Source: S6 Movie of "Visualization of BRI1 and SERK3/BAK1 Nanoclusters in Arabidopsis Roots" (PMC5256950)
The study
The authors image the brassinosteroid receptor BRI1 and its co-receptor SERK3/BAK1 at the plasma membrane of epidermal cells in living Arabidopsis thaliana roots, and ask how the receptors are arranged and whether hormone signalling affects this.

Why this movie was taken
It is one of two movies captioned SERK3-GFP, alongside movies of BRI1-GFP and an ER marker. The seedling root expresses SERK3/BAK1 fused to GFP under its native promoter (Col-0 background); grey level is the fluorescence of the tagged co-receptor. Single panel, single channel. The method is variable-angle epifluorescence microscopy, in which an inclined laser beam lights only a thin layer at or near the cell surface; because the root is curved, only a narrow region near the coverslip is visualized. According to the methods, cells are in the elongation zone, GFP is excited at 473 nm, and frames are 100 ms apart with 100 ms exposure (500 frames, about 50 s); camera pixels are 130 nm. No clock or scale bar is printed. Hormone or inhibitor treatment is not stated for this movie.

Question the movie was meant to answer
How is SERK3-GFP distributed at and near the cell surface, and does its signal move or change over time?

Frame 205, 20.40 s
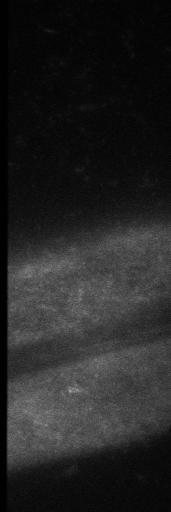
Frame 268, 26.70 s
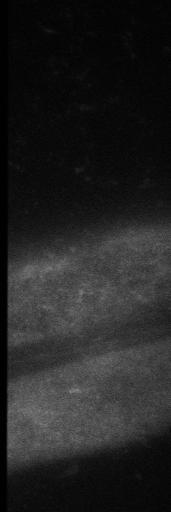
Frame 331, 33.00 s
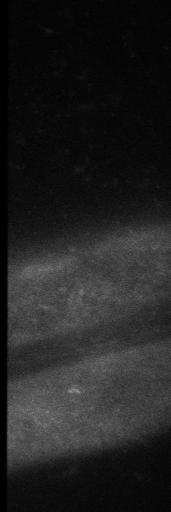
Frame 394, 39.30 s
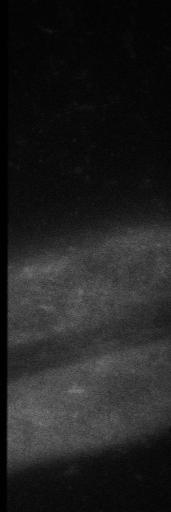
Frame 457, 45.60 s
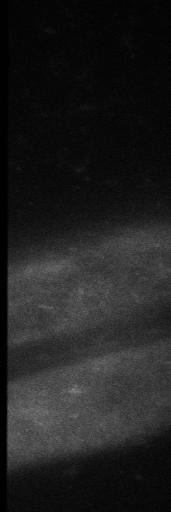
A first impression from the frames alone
Two short, fixed SERK3 lines with different orientations emerge from the fading mosaic. SERK3-GFP marks a mid-cell streak running across the cell (about 1.7 µm in the notes) and a second streak oblique to the cell axis (about 1.6 µm). The mid-cell streak is clear from about 17 s; the second is traceable earlier and plainest at 27.0, 32.7 and 41.3-48.4 s. Both keep place and orientation, and the second gains slightly against its dimming surroundings. The background describes receptor distribution but no linear SERK3 structures. Because the orientations differ, one optical fringe or scan artefact is unlikely. Inference: tubular ER or endosomal compartment, vesicles held along a cortical filament, an ER-plasma membrane contact, a membrane fold or a linear membrane assembly. A pool supplied from elsewhere or lying deeper would survive bleaching best.

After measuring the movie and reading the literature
Two fixed streaks may be deposits on glass
Two small bright marks outlast the fading receptor pattern in one root cell; one is a true short line that stays still with the specks on the glass while the cell creeps, so it is more likely a deposit than a receptor structure, and the other is uncertain.

SERK3/BAK1 is a membrane co-receptor; its GFP signal forms a fine mosaic on the outer face of a root epidermal cell. As that mosaic bleaches in this movie, two short marks stand out in one cell. Are they SERK3 structures? The tests that would decide (untransformed root, membrane dye, moving the root, bleaching a mark) cannot be run here, so cause remains inferred.

The marks are real: they sit in the same place in all two-second averages, and are two of only three persistent line-like sites in that cell. Only one is a stable line, about 2.1 by 0.56 µm, from 10 s to the end. It is detectable in the first ten seconds, so it is unmasked rather than formed, and its 'gain' is only relative: it dims by 6% after 10 s while its surroundings dim by 22%. The other mark shrinks to a spot and fades faster than its surroundings.

The bare area beside the root holds many fixed specks and rods that cannot be cell structures, some the size of the line. The cell crept 0.64 px between 15 and 45 s, the off-root field 0.09 px and the line 0.11 px. Only 1 of 71 equal windows in the same cell moved as little as the line, against 3 of 71 for the other mark. Hence a deposit on the glass or outer wall is the best reading for the line (about 60%) and an open one for the spot (about 40%).

Several measurements cut the other way. None of the eight strongest off-root rods is as strong as the marks. One of ten off-root objects moved with the root. In the next cell 9 of 111 windows were as still as the line, and single-spot tracking is noisy. A rod-like patch in that next cell travels with its cell, so cell-borne marks of this size occur. Immobile membrane SERK3 therefore stays the main rival.

No persistent rod was found in the tested regions of the other SERK3-GFP movie or of BRI1-GFP movie S4. The paper describes nanoclusters and vesicles; I found no lines or debris mentioned, while its untransformed control shows fluorescent dots. Rows of related receptor clusters on actin are published with filament markers; those are absent here.

What remains is a caution for this movie: the line cannot be assigned to SERK3, and drift against off-tissue specks should be checked before naming such a structure.

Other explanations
(a) Immobile SERK3-GFP patch or membrane fold, about 20% for streak 2 and 35% for streak 1. For: brightness, the cell-borne patch in the next cell, bright compact patches in BRI1-GFP cells of Fig 3A, GFP-like fading of streak 1. Against: little shared drift for streak 2.
(b) Organelle (ER tubule, endosome, vesicles on a filament), about 10%. For: vesicles are reported under the membrane. Against: the ER movie's pattern falls to correlation 0.38 in 24 s vs 0.80 for the streak 2 box (box was chosen for its feature, so only indicative). A contact-site ER piece is not excluded.
(c) Wall autofluorescence, about 10%. For: untransformed Col-0 shows fluorescent dots. Against: no lines seen in that one image; wall should drift with the cell.
(d) Noise, duplicated frames or fringe, under 3%: split halves agree, no duplicated frames, different contrast histories.

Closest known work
PMC5383397 (passages opened): FLS2 and BRI1 clusters in pearl-chain rows often on actin, with dim lines over microtubules. Same: linear arrangement of a related receptor at the membrane. Differs: other receptors, filament markers present, many rows rather than two isolated marks. PMC8791635 (passages opened): static BAK1-mCherry/FLS2-GFP nanodomains by VA-TIRFM; foci, no lines in passages read. PMC5853057 (passages opened): VAEM images what lies closest to the coverslip; no debris control found. PMC3219692 (keyword search): no match. PMC5256950 (opened): source. What is left as new: nothing biological established; only the observation that one fixed line in a bleaching VAEM movie follows the glass rather than the cell.

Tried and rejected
A masked registration failed its sanity check (0.7 px returned -9.1) and was discarded; the rewritten version recovered 0.70/-0.30. Unmasked drifts were a lead only. Free fits of streak 1 were unstable after 30 s. Single-spot drift was too noisy to decide. Noise, duplicate frames and fringes rejected. Rod hits on printed arrows in S2 and S3 were discounted.

